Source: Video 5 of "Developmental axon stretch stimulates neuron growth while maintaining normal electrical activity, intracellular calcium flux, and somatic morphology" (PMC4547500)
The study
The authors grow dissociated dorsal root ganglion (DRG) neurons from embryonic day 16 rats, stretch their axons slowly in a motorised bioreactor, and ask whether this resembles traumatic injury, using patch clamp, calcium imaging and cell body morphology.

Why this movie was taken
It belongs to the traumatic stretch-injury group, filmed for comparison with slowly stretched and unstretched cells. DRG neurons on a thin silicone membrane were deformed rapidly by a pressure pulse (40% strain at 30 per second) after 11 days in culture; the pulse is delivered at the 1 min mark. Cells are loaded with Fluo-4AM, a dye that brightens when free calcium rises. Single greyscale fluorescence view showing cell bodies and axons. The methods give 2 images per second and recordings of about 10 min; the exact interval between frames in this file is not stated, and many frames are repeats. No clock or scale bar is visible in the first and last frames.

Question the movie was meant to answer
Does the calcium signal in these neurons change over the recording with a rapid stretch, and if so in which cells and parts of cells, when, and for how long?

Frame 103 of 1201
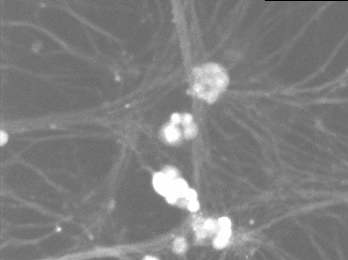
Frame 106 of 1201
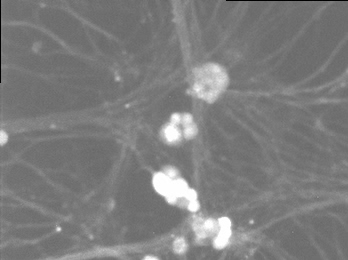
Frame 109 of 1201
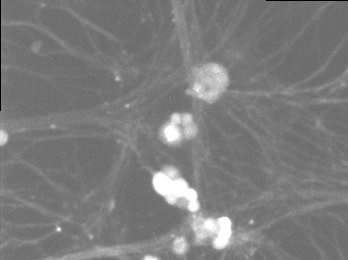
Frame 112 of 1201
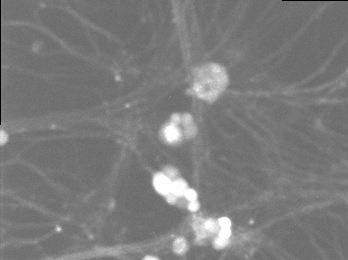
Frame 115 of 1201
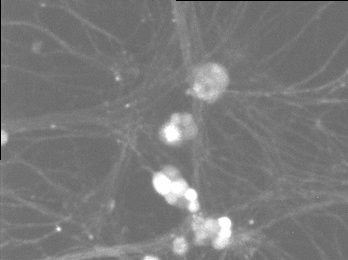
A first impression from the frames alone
Size of the stretch response does not predict which cells hold calcium for minutes. Seen: the large blunt-end and inner somata saturate at frame 103 but mostly clear within tens of seconds. The cells saturated late (two small round cells and the lowermost column cell) had first partly cleared and then reloaded. Inference: the acute load and the late load are probably different processes, the late one depending on cell type, excitability or a switch-like calcium state. Saturation prevents ranking of the true acute peaks.

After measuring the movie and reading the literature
Two late-bright neurons were active before the stretch
After a sudden stretch 13 of 13 measurable nerve cells in one field brightened briefly, and of the three that ended persistently bright two were already clearly flickering beforehand and the third only weakly, so this late state may be ordinary spontaneous activity rather than a second phase of injury.

What cannot be tested comes first: there is no unstretched calcium movie, no second rapid-stretch movie and no subtype or viability stain, so causes below are inferred from one field.

A sudden stretch brightened 13 of 13 measurable somata at once. The large blunt-end, inner and underside cells then recovered, half way by frames 163, 130 and 115, to offsets of about 15 grey levels. Three of 13 ended much brighter; the other ten gained 0 to 26 levels. So far the first reader is right.

The proposed sequence, load, clear, reload, holds for two of those three. The lower small round cell falls to 192 and saturates again from frame 217; the lowest column cell returns to about 190, flashes repeatedly and saturates from frame 685. The upper small round cell was already saturated at frame 64, before the pulse.

The first reader missed that the late cells were active beforehand. This is clear in two (signal ranges 55 and 48 levels) and weak in the third (16). They are the three most variable of 13, but the weak one barely exceeds its neighbour in the column (14), and two of the ten cells that did not reload also fired before the pulse. Prior activity is a lead, neither a sufficient sign nor a proven cause.

On size, two other small somata did not reload. On acute load, Supplementary Figure S1 shows the same field with little clipping: the blunt soma is brightest in its clump just after injury and near its start at nine minutes, when the three late cells dominate. Figure 7C points the other way for plotted cells: the largest peak keeps the highest plateau.

The source paper already marks these cells in Figure S1 as persisting. It also reports a raised baseline in 95% of injured cells, and minute-long waves in one or two cells per culture, in control and injured cultures alike, left out of the analysis. Cells responded to the imaging light, with more spiking late in all groups. In slowly stretched Video 2, one of five tracked cells or clusters shows such a rise, but without clear flickering before it.

Best explanation, about 55%: a shared brief stretch response plus spontaneous long calcium activity in a few cells. An injury-triggered second phase remains at about 28%, because three cells in one field exceed the quoted one or two and stay bright to the end. Nearest known is the source itself; left as new is only that two of its three marked cells had cleared first and two were clearly active beforehand. A caution about Figure S1, not a new phenomenon.

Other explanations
1. Injury-triggered second phase (delayed calcium deregulation or membrane failure), alone or added to prior activity. For: s2 and colBot load, clear, then hold a plateau to the end; the analogous excitotoxic event has stochastic timing (PMC9313431). Against: s1 reached the state before the pulse; similar waves reported in controls. Untested: no death marker. Likelihood 28%.
2. One process, with the largest acute load leaving the largest residue. For: in Fig. 7C the plotted cell with the largest peak (4.8 F/F0) holds the highest plateau, about 1.8; the slow-clearing blunt and inner cells keep +15-16. Against: in Fig. S1 the acutely brightest clump soma is not among the late bright cells, although baselines differ and F/F0 there was not measured. Likelihood 7% for full reload; it may hold for the mild offset.
3. Cell type or size alone. For: s1 and s2 are small. Against: colBot is larger; two other small somata did not reload. No subtype stain; the authors only assumed TrkA+ nociceptors. Likelihood 7%.
4. Artefact: focus, drift, scaling or spill. Against: background steady, drift at most 0.3 px, neighbours unchanged, same cells marked in Fig. S1C. Likelihood 3%.

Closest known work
PMC4547500 (source, opened) is nearest: same cells, persistence in a subset, raised baseline in 95%, minute-long waves in control, slowly stretched and injured cultures. Left as new: only that 2 of the 3 marked cells had cleared before reloading, and that 2 of 3 were clearly (1 weakly) active before the pulse.
PMC10090399 (opened, passages): same laboratory, rapid 40% and 60% stretch of DRG and cortical neurons with Fluo-4; axonal influx does not scale with strain and is blocked by lidocaine in DRG neurons. Differs: axons and averages, recordings of about 7 min; no late reloading of somata in the passages read.
PMC9313431 (opened, passages): stochastic delayed calcium deregulation after glutamate in cortical neurons; one cell deregulated spontaneously before glutamate. Differs in stimulus and cell type; analogy only.
PMC11507231 (abstract only): scratch injury and calcium disruption.
Magou et al. 2011, cited by the source: not found, not read.

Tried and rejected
First version said all three late cells were already active; narrowed after peak counts and neighbour regression left s2 weak and close to colMid. Halo rings as a proxy for clipped peaks: contaminated by neighbours at frame 103, rejected. Spill from s1 as the source of s2's early bump: mostly rejected (SD 3.8 to 3.1 after regression; s1 halo changes only 1-2 levels), but s1 is clipped for part of the window so the regression is incomplete. Matching Fig. 7C traces to movie cells: not possible. Fig. S1 pixels were not available to Python, so judged by eye. Video 2 tracking is crude, with steps at strain increments; only the c1 rise stands clear (max +27 against at most +6 in four others), and its only earlier peak (frame 175) coincides with one in c3, so it is movement.

